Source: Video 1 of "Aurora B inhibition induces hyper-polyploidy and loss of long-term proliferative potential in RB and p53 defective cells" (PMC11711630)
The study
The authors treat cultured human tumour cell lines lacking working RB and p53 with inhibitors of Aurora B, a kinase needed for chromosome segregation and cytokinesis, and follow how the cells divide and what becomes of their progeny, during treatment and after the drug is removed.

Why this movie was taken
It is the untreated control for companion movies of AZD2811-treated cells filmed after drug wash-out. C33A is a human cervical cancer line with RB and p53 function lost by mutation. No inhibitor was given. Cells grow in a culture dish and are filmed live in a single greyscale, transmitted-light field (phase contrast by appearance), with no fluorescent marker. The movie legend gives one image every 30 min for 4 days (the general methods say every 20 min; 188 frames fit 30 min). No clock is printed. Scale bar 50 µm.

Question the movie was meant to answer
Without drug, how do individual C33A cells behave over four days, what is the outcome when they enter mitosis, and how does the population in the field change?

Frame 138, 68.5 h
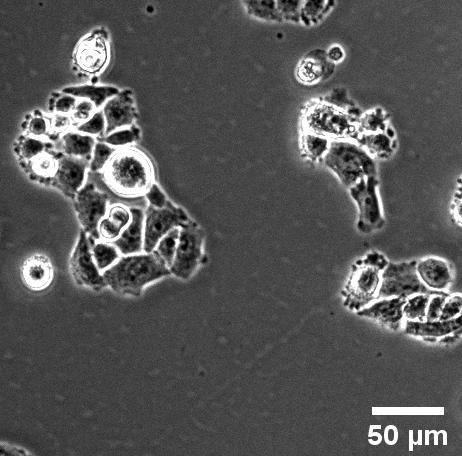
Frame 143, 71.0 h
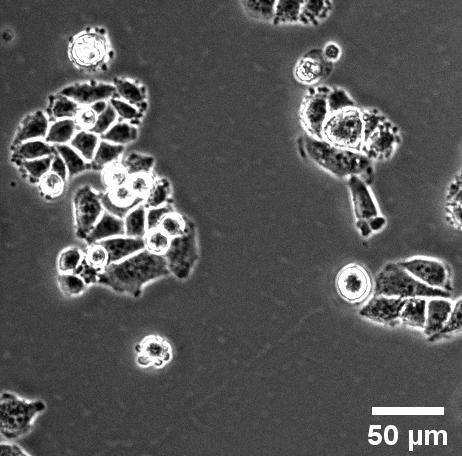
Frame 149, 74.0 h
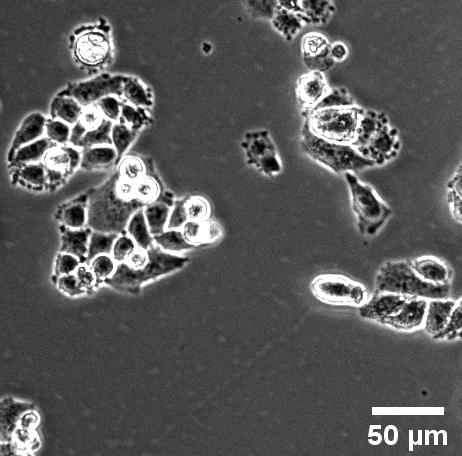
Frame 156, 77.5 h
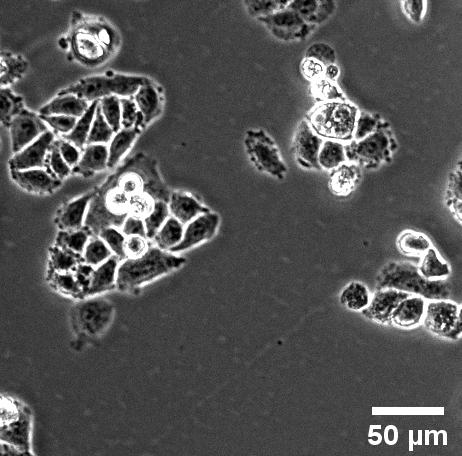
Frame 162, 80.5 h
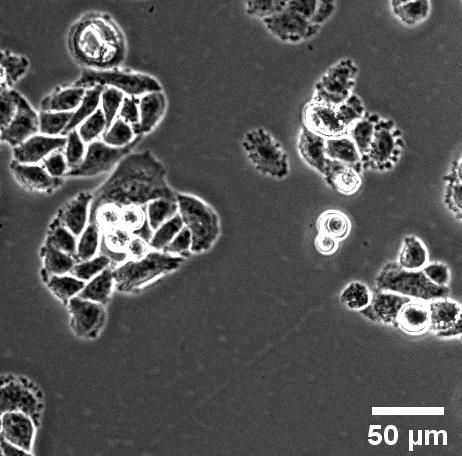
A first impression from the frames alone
The giant twice rounds and leaves a large re-adhering product, with small round by-products after the first mitosis. Seen: a sphere of about 28 µm with a clumped centre at 68.5 h gives several lobes, then three bodies of about 11-15 µm that never spread by 81.5 h, while a broad pale cell spreads from beneath them by 72 h. That cell, with many nucleolus-like spots at 82-88 h, rounds at 88.5 h to a similar diameter and gives unequal bodies. A large speckled cell is flat again by 89.5-90.5 h and is still flat at 93.5 h. Inference: one line may stay adherent and cycle about every 20 h while shedding part of its volume, instead of dying or splitting evenly. A similar size at the second rounding would mean that growth replaced the lost volume. Established: tetraploid cells without p53 have more multipolar mitoses. What makes this more than one failed division is the possible repeat in the same lineage without drug. Overlap hides the first division, so the lineage is only probable.

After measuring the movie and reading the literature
Untreated giant cancer cell divides unequally, probably twice
In one untreated cervical cancer culture, a single giant cell rounded up, apparently pinched off about three small bodies that did not spread and probably flattened again as a giant cell, which 20 hours later rounded to about the same size and broke up again, this time leaving a flat cell less than half as large.

What is untested comes first. This is one cell in one untreated movie without markers, so DNA content, spindle poles and chromosome condensation in the second event cannot be examined. The one natural lineage marker, a bright inclusion present to 68.0 h, is not seen in the later pale cell, which counts against continuity.

What is seen: at 68.0 h a flat giant covers about 1600 um2 and has many nucleolus-like spots. At 68.5-69.5 h it is a sphere of about 27 um, some 3.4 times the volume of one ordinary rounded neighbour. Its centre becomes a dark mass, it is lobed at 70.0 h and by 71.0 h three round bodies lie there. They add up to about a third of the sphere volume, never spread, and are gone by 82.0 h. From 71.5 h a pale flat cell spreads beneath them and reaches about 2100 um2. It stays at that site to 88.0 h, rounds to 28 um, is lobed at 89.0 h and flat again at 89.5 h.

So 2 of 2 roundings have similar size, but only 1 of 2 leaves a giant-sized product with followed non-spreading bodies. After the second, the large speckled cell is 635-845 um2, under half its parent, while other flat cells occupy the emptied ground. "Cycling while shedding volume" is supported for one cycle, not two. Equal diameter is weak evidence by itself, because other objects in the field also give 25-30 um rings.

The best explanation is ordinary for polyploid cells lacking p53: an unequal multipolar mitosis in which some furrows fail, followed by another unequal division. The 20 h interval matches the untreated cycle in Fig 2A. Cause, multipolarity and regrowth are inferred.

Related unequal or multipolar divisions occur in 2 of 2 treated movies, but the two-event sequence was not demonstrated in either, and no second untreated movie exists. The source paper reports this class for treated cells, including buds with little or no DNA and large cells dividing several times (Fig S3), and plots a small abnormal share in controls (Fig 3E). Fig 3B prints this giant without comment; Fig 1B includes a few untreated cells of high DNA content. Elsewhere, spontaneous multipolar division of polyploid cells and repeated abnormal mitosis in one giant are established. What is left is one undrugged example: a new case of a known kind.

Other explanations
1. The pale cell is a pre-existing neighbour spreading into the gap (15-20%). For: inclusion not seen afterwards, overlap. Against: the nearest dark neighbour stays distinct to f144 with a rounded cell at its place at f145, while the pale cell appears under the bodies and soon has giant size and many nucleolus-like spots.
2. The bodies drifted in (5-10%). For: loose bodies float through the movie. Against: they appear exactly at the lobed sphere; none lies on the giant at f137.
3. The second event is contraction without chromosome condensation (about 25%). For: one frame, granular centre. Against: it lobes and new flat pieces occupy the ground within 60 min.
4. The extra flat cells at f180 are neighbours moving in (about 35% for the right cell, 50% for the upper one); crowding prevents a decision. If so, the loss of area in event 2 is still real, but the split would be unproved.
5. Complete first division followed by re-fusion (about 15%); not separable from failed cytokinesis at 30 min per frame.
6. Image artefact (<2%): drift is small.

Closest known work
Nearest: PMC11711630 (source, opened): same line, same outcome class (one large plus small daughters, buds, several rounds in large cells) after Aurora B inhibition, plus a small abnormal fraction in controls. Left as new: one undrugged cell with two successive, size-matched roundings.
PMC6721694 (opened, passages): polyploid MGC-803 and MCF-7 cells arising by slippage, failed cytokinesis or fusion, including spontaneously in controls, go on to bipolar or multipolar division (0.59% and 1.37% spontaneous multipolar). Passages read do not show a giant re-forming with non-spreading by-products.
PMC9957731 (opened, passages): giant ovarian cancer cells with asymmetric mitosis and two successive abnormal mitoses in one cell, in organoids with fluorescent markers; no non-spreading bodies in passages read.
PMC9560164 (opened, passages): lineage tracking; p53 silencing raises fusion and death, leading to multipolar division without other drug; it counts daughters rather than sizes in passages read.
PMC13325660 (opened, passages): spontaneous tripolar mitosis in MCF10A, 1-2%, progeny mostly survive; single divisions.
PMC3208627, PMC4089188 (search abstracts only, not opened): more multipolar mitosis in p53-deficient tetraploids; asymmetric budding division of giant cancer cells.

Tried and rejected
Cluster areas merge with a neighbouring loose cell from f156 and were not used. Ring fits on two ordinary rounded cells at f170 failed; the f164 fit of the third body (5.6 um) is unreliable. The automatic ring census (2293 rings) also fires on cell clusters, the largest radii and persistent bright bodies, so no frequency of giants is claimed from it. The numerical inclusion count after f165 picks up cell borders; only the images were used. Inner brightness of the spheres does not identify mitosis. Movie 2 f88-126 showed loose debris and a blebbing death, not a clear repeat. Two further searches gave no closer match.

